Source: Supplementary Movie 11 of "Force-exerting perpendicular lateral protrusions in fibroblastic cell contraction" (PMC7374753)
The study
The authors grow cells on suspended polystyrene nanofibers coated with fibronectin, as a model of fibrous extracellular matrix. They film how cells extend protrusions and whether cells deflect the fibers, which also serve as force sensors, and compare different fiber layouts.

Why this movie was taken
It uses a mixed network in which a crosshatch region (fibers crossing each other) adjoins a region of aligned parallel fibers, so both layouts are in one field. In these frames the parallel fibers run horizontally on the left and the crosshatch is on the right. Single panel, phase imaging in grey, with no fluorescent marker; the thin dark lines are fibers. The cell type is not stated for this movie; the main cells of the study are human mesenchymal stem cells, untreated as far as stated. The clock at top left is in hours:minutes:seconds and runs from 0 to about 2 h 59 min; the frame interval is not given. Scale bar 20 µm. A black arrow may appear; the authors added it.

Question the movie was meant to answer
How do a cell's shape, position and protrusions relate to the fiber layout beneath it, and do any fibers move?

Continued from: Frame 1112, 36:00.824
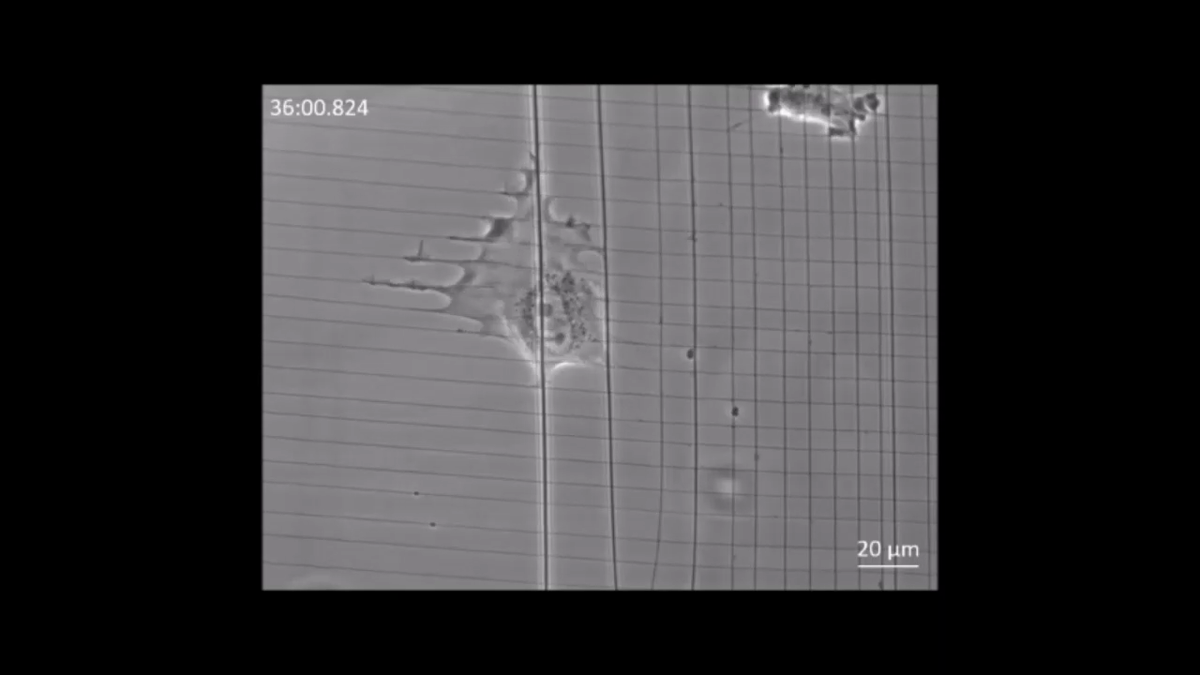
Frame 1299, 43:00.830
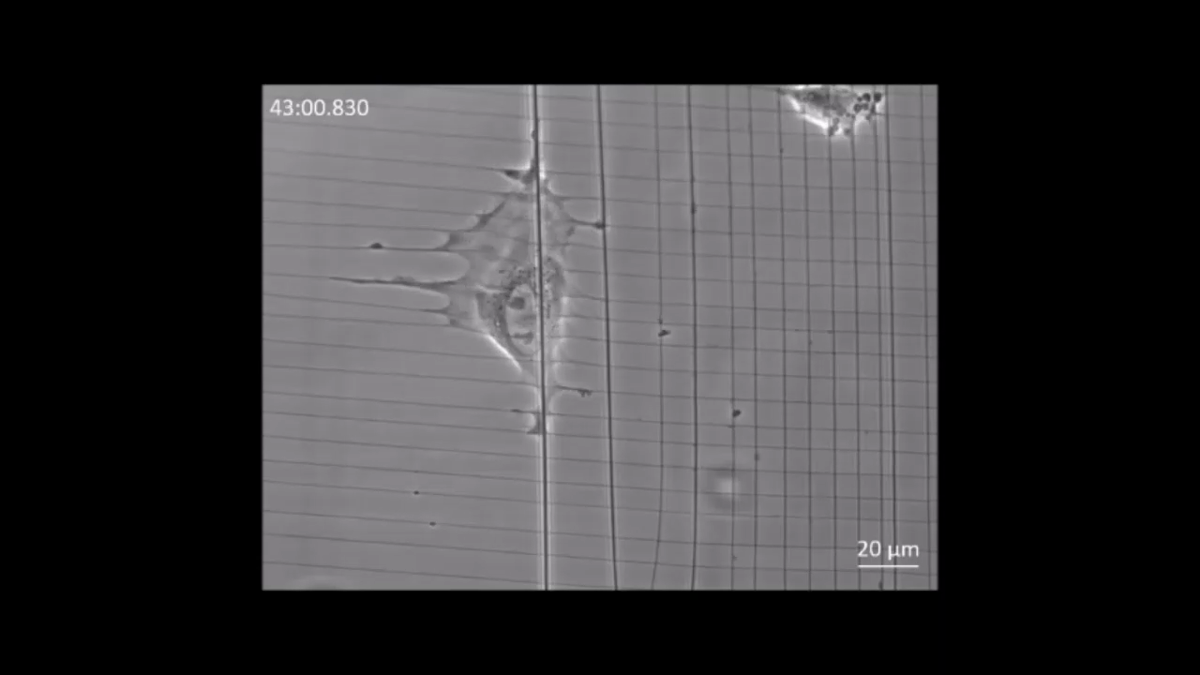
The main cell has brought its nucleus across the border fiber into the parallel region, and its fan now visibly bends the aligned fibers. From about clock 37, two fibers held by the fan's fingers are drawn along the upward arm, by about 3.5 and 2.3 µm at 43:00, while fibers under the lower web are drawn toward each other by 1–1.5 µm. Fibers beyond the cell stay put, so this is probably myosin contraction of the web rather than drift.

The nucleoli advance about 10–12 µm, with most of the nucleus past the fiber by clock 40. The trailing flank meanwhile gives up its broad hold on the second thick fiber, leaving one thin process attached, probably an adhesion that outlasted the others as tension drew the rear inward.

The cell also sends a new process about 20 µm down the border fiber, with small fingers where it meets cross-running fibers. The opposite end advances until about clock 40, then draws back to a short ruffling tip, so this fiber now serves as a track both ways. The longest finger gains about 11 µm, then stalls near 70 µm past the fiber by clock 41.

The moving bead again creeps about 10 µm toward the cell, so its tether probably had not fully broken, as I proposed. The second cell shortens further.

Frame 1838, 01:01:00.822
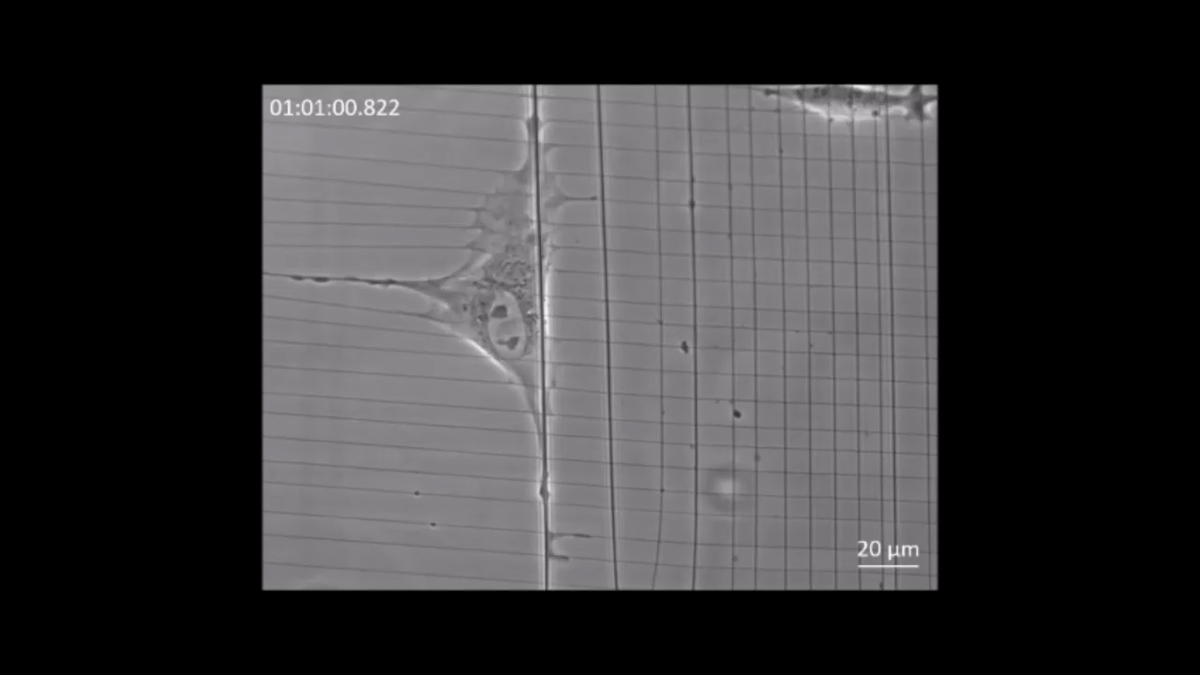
The main cell is exchanging its broad fan for a three-armed shape, with two arms along the border fiber and one along an aligned fiber, while keeping its strongest pull yet on the fan's fibers. The fiber nearest the long arm is bowed about 5.5 µm toward the upward arm at clock 50, the next about 4.4 µm soon after, and a third joins by about 2.5 µm. They ease only slightly by 1:01. The contracting web thus stays anchored even as its edge withdraws.

The downward arm lengthens steadily by about 42 µm in 18 minutes and sprouts small fingers where it meets cross fibers. The upward arm first draws back, then gains about 17 µm after clock 52. The longest finger resumes growth: it shortens by about 8 µm, surges between clocks 49 and 52, and passes out of view, more than 90 µm beyond the border fiber. Its earlier stall was only a pause.

The shorter fingers and the sheet beside them withdraw, leaving long concave edges, probably as tension concentrates on fewer adhesions. The nucleus advances only about 6 µm, clearing the border fiber but staying beside it, perhaps held by opposing pulls.

The moving bead creeps toward the cell, then jumps back about 14 µm between clocks 55 and 58, so a repeatedly stretched tether remains plausible. The second cell respreads lengthwise along the cross fibers.

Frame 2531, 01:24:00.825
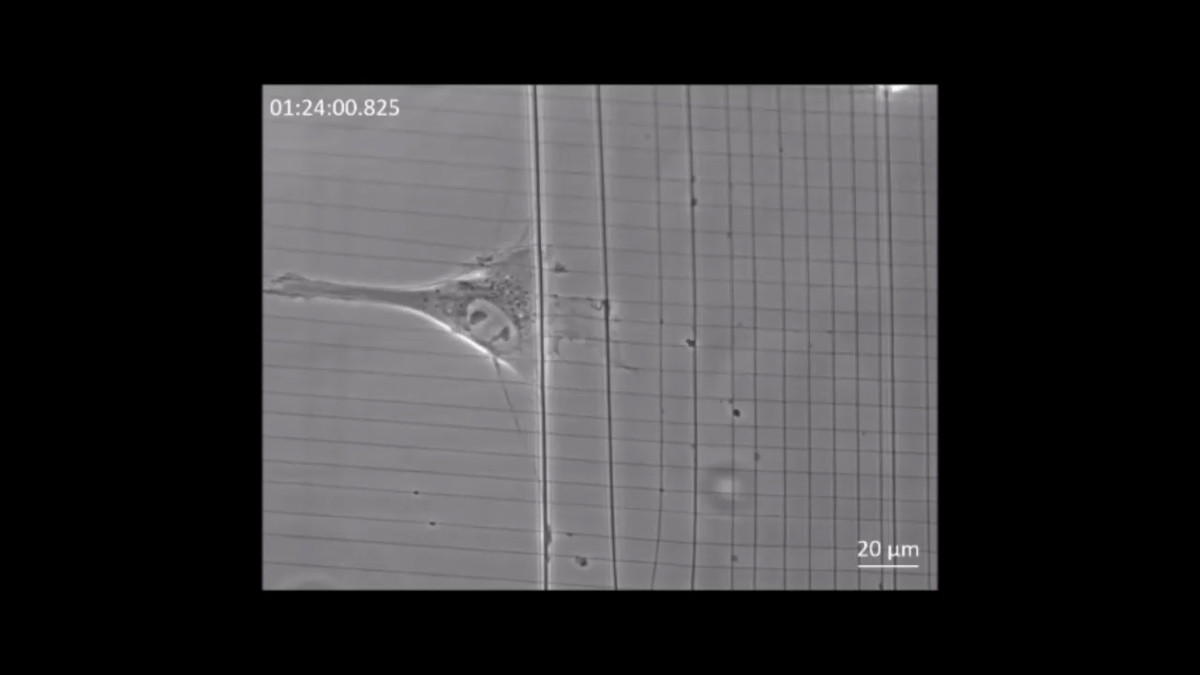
The main cell shifts its hold to the aligned-fiber arm, widening it while dismantling both arms along the border fiber. A ruffle beside that arm at clock 1:08 reaches a neighbouring fiber, and by 1:12 the arm is a broad band running toward the field edge, so reinforcement precedes release.

The upward arm and its fan then thin and collapse. One side process reaches the second thick fiber by 1:16, lets go, slants back with a dark tip by 1:20, and is gone by 1:24. The downward arm tapers and finally detaches, leaving a thin strand off the fiber, probably a retraction fiber, and residual dark material farther down.

The fibers report this change of grip. The fan holds its nearest fiber about 4 µm off line until about 1:17. As it collapses, the outermost fan fibers spring back at 1:21, but the next two swing past or up to their resting lines toward the body, one ending nearly 3 µm beyond. The shrinking web therefore still gripped them.

The nucleus advances about 5 µm and turns roughly 35° toward the aligned arm, much of it in the last four minutes, supporting my guess that opposing pulls held it. Small processes still reach into the crosshatch. The second cell compacts and almost leaves view.

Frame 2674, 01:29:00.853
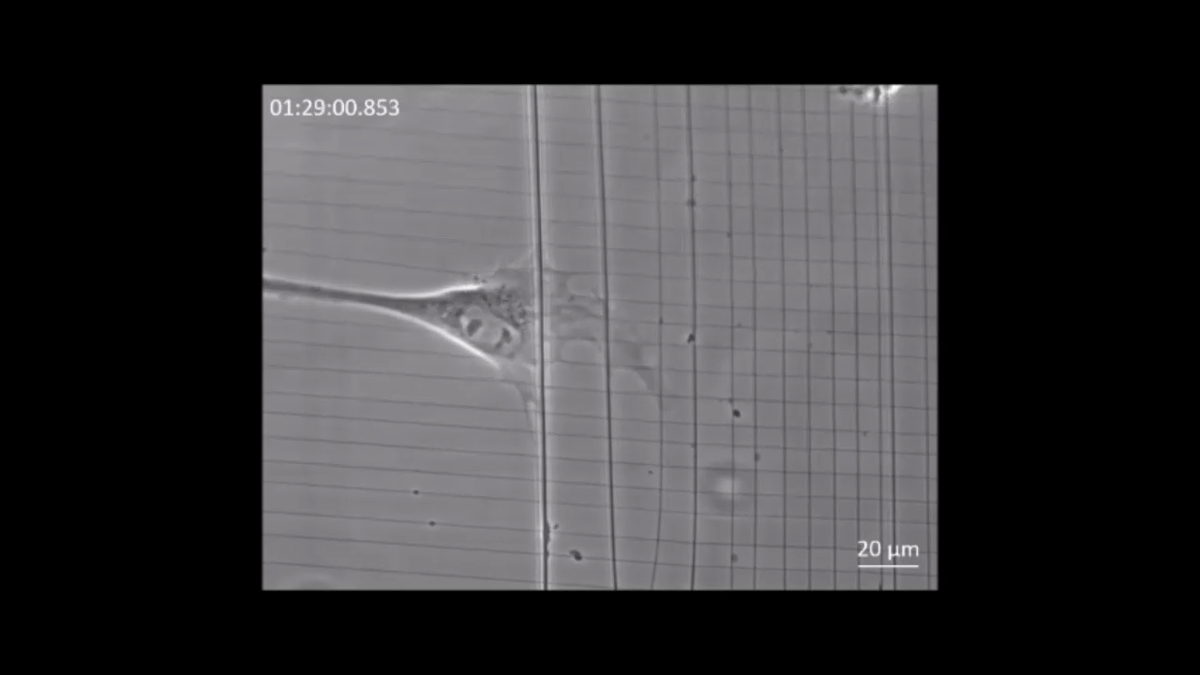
The main cell is rebuilding a foothold in the crosshatch, so its shift toward the parallel region is not final. Until clock 1:26 it sends thin processes along cross-running fibers. The lowest slants past the second thick fiber and reaches the next one, nearly 40 µm from the border fiber. Very thin sheet then spreads between them by 1:28–1:29, leaving rounded pockets. Fingers leading and web following suggests adhesions form on fibers first, then actin-driven membrane spans the gaps.

Below the body, membrane also spreads along the leftover thin strand and regains the border fiber, so that retraction fiber probably acts as a ready-made track.

Meanwhile the aligned arm loses its side ruffle and narrows to a smooth, taut band. The web above the body pulls on aligned fibers: the nearer one bows about 3 µm toward the body by 1:27 and stays there, while the farther one eases from nearly 3 µm to under 1 µm as its grip is lost. The arm itself shifts sideways by several micrometres toward the next fiber, probably drawing its own fiber with it. The nucleus barely advances but turns roughly another 15° toward the arm, consistent with pull between both ends. The second cell comes back into view, bright-edged and lobed, so probably thick or rounded.

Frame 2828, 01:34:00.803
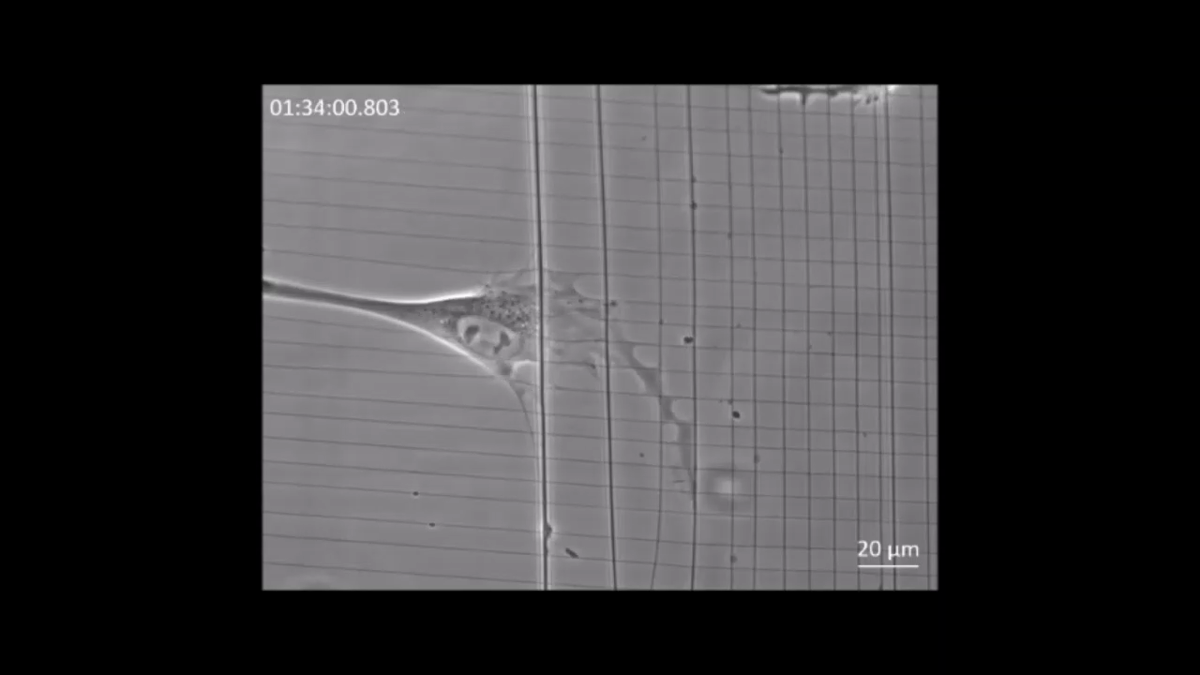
The main cell is turning its new crosshatch foothold into a long arm, built one fiber at a time. A thin process first steps diagonally from the third vertical fiber toward the next, reaching it by about clock 1:31, and then runs down it. The tip advances roughly 34 µm in five minutes, ending about 50 µm sideways from the border fiber. The arm behind darkens and widens, but keeps rounded pockets between crossings. This fits adhesions forming at the fibers, with tense membrane held between them.

Below the body, the regained foothold does not last: the web withdraws after clock 1:31, leaving a thin strand and opening a gap beside the border fiber. So the leftover strand was, at best, a brief track. The aligned arm stays narrow and taut, and the nucleus barely shifts, so the new arm is not yet drawing it back.

The second cell respreads about 25 µm along a cross fiber, with short spurs where it meets vertical fibers. The aligned fiber above the body stays bowed by more than 2 µm, and one below now bows about 1.5 µm, both toward the cell. The crosshatch fibers under the new arm show no comparable shift, perhaps because their crossings brace them.

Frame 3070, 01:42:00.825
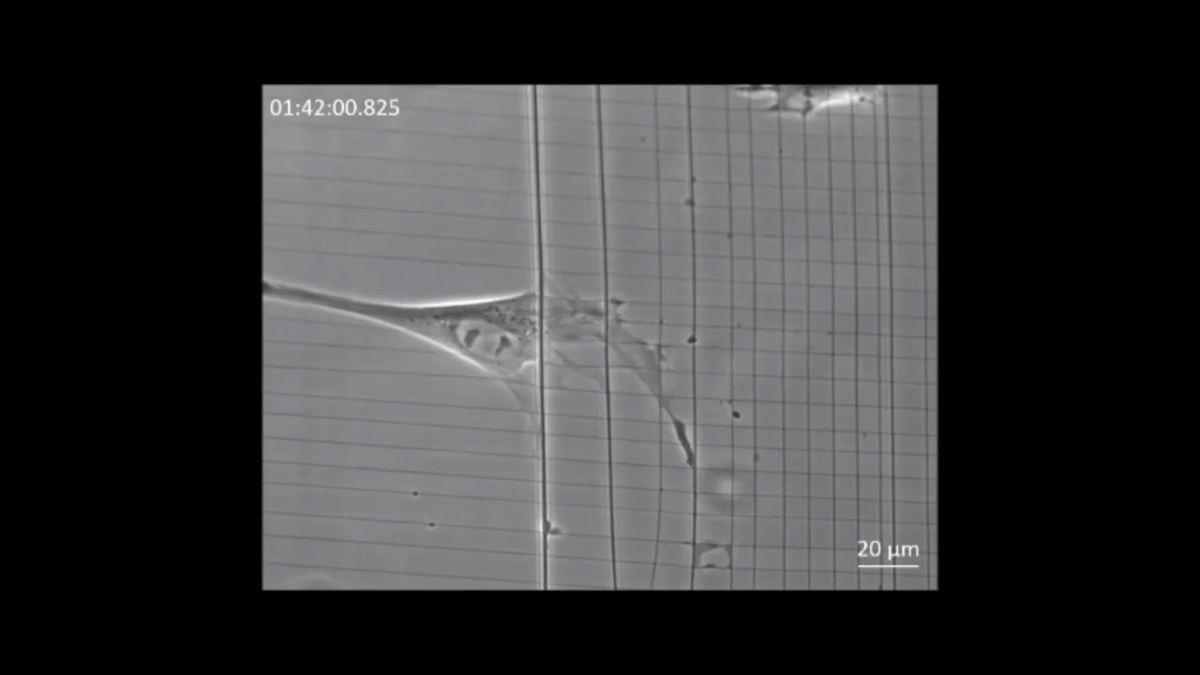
The main cell is splitting its crosshatch arm into a far foot and a contracting shaft. Until about clock 1:36 the tip keeps running down the fourth vertical fiber. By 1:38–1:39 it has crossed to the next one, and by 1:41 thin membrane spans one lattice opening with an arched lower edge, again as expected for a web pinned at adhesions.

Meanwhile the arm behind loses its scalloped pockets and becomes straight and narrow, with a dark, thick end about 25 µm short of the foot. Myosin contraction has probably drawn cytoplasm back while the foot's adhesions held. No link is clear along the intervening fiber, so the foot may be joined by a very thin strand or already cut off.

Nearer the body, a side process reaches the third fiber. The thin sheet over the body's upper edge withdraws, leaving a taut border, and the aligned fiber it held straightens from more than 2 µm off line to rest by 1:38. That recovery shows the bow was an elastic response to the sheet's pull. The fiber below the cell stays bowed about 1.5–2 µm. The nucleus barely moves, so the arm still does not pull it back. The second cell thickens and re-enters view.

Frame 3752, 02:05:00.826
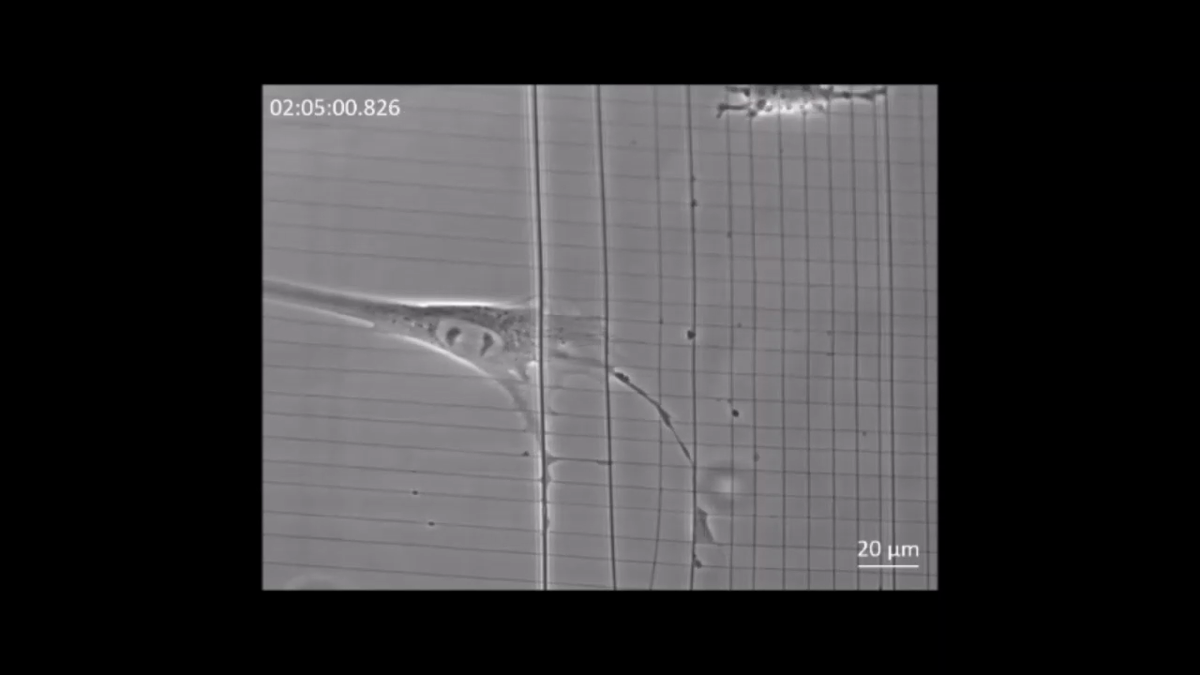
The main cell is losing its crosshatch arm and shifting its hold back toward the parallel region. Until about clock 1:49 the arm still widens onto the fourth vertical fiber, with membrane arched around open pockets. From 1:53 it narrows, and by 2:05 it is a beaded thread beyond the second thick fiber, probably as actin support and cytoplasm withdraw while distal adhesions hold. The far foot lets go of the fifth fiber and becomes a small triangular web on the fourth. The thread meets that same fiber, so a thin link is plausible, though continuity remains unproven.

The nucleus moves about 6 µm toward the aligned arm, more than half after 1:57, as the crosshatch arm becomes thread-like and the aligned arm broadens; the balance of pull has probably shifted. Meanwhile the cell regains the border fiber below its body, and a spur there reaches the second thick fiber by 2:05. The second cell contracts into a compact, bright mass, then re-extends along cross fibers. The aligned fibers above the body lie at rest, while the one below keeps a steady inward bow of 1–2 µm, so sideways pull is low but not absent.

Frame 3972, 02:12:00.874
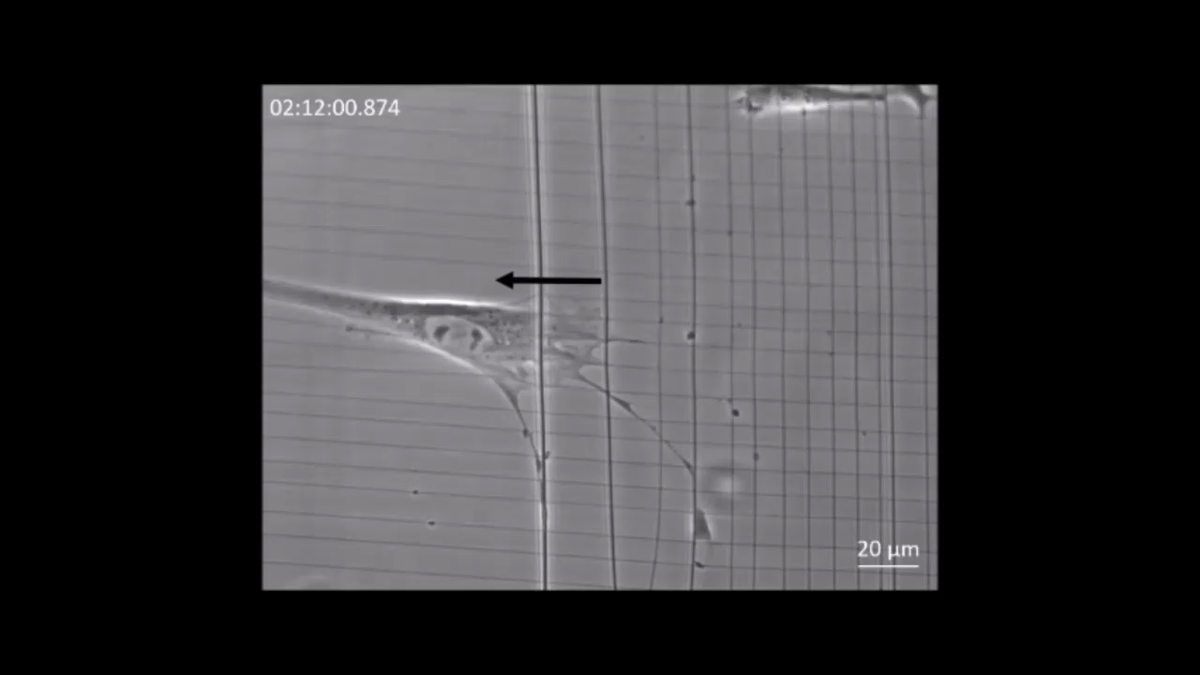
The main cell is loosening its intermediate holds at the rear while its body moves onto the aligned fibers. The spur below the body leaves the border fiber by clock 2:08. Its dark remnant at the second thick fiber then returns to the border fiber by 2:12, probably along a strand too thin to resolve. The arm above it tapers from a web to a taut thread.

The beaded crosshatch thread also slips off its corners at the second and third vertical fibers and pulls straight, with a bead sliding toward the body. It still ends at the fourth fiber, so tension is probably carried to that anchor, supporting the link I left open.

The nucleus advances about 4 µm, roughly half after 2:09, as these side holds weaken. Yet by 2:11 a thin process reaches past the second thick fiber along a cross fiber, so the rear still probes. The second cell extends its far end. The authors' arrow appears with its tip in the gap above the upper flank, beside the border fiber. No process is visible there yet and the fiber beyond is still at rest, so it marks a site to watch. The fiber below keeps its slight inward bow.

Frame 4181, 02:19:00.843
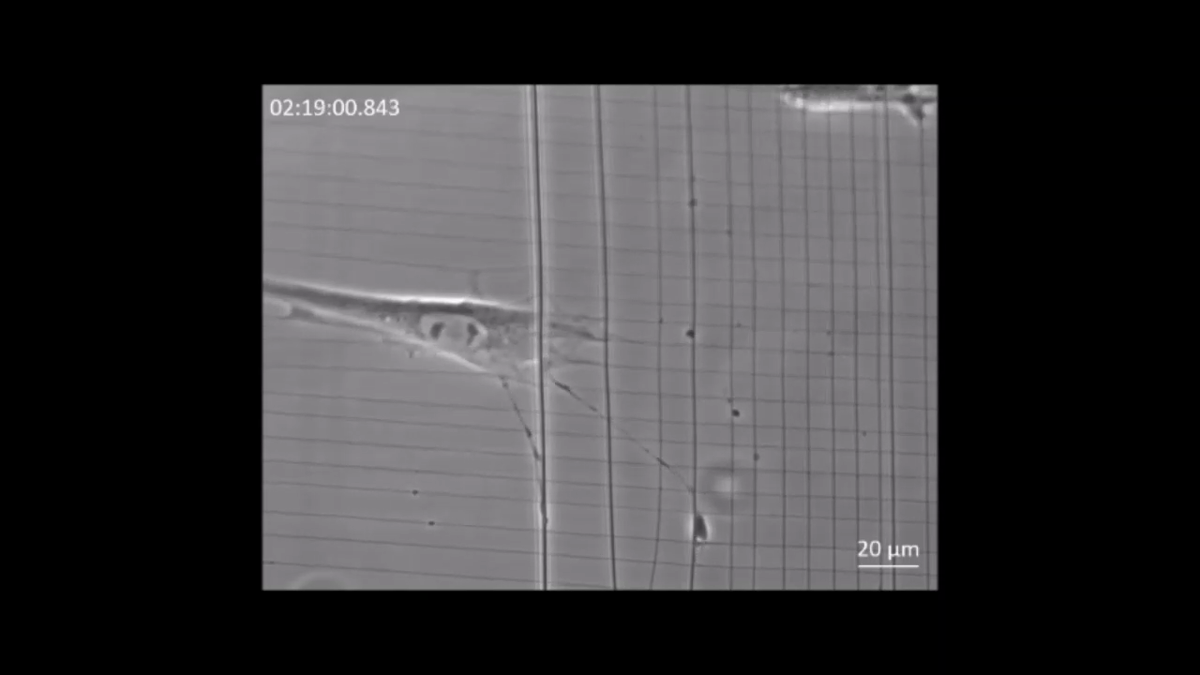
The main cell reaches sideways across a bare gap, grips the next aligned fiber and begins to pull it. At the authors' arrow, tiny spikes appear on the upper flank by about clock 2:14, just as that fiber starts to bend. By 2:16 a thin process crosses the gap of about 10 µm nearly at right angles to the fibers, and by 2:19 the fiber is drawn about 3 µm toward the cell. Bending before a clear process is seen suggests first contact by a thread too thin to resolve. This is probably what the authors' movie legend calls a perpendicular lateral protrusion; actin growth would extend it and contraction would load the fiber.

Along the front, a thin process on the next aligned fiber below the main arm advances about 17 µm by 2:15 and a few more by 2:19; sheet then fills in behind its tip.

Behind, the web between the two thick fibers shrinks to pointed processes. Both beaded threads thin and straighten as their bases draw into the body. The crosshatch thread peels about 8 µm along the fourth fiber toward the remnant, which compacts, strengthening the case for a continuous, tense link.

The nucleoli advance only 1–2 µm, so weakened holds have not yet freed the body. The second cell withdraws its near end about 14 µm.

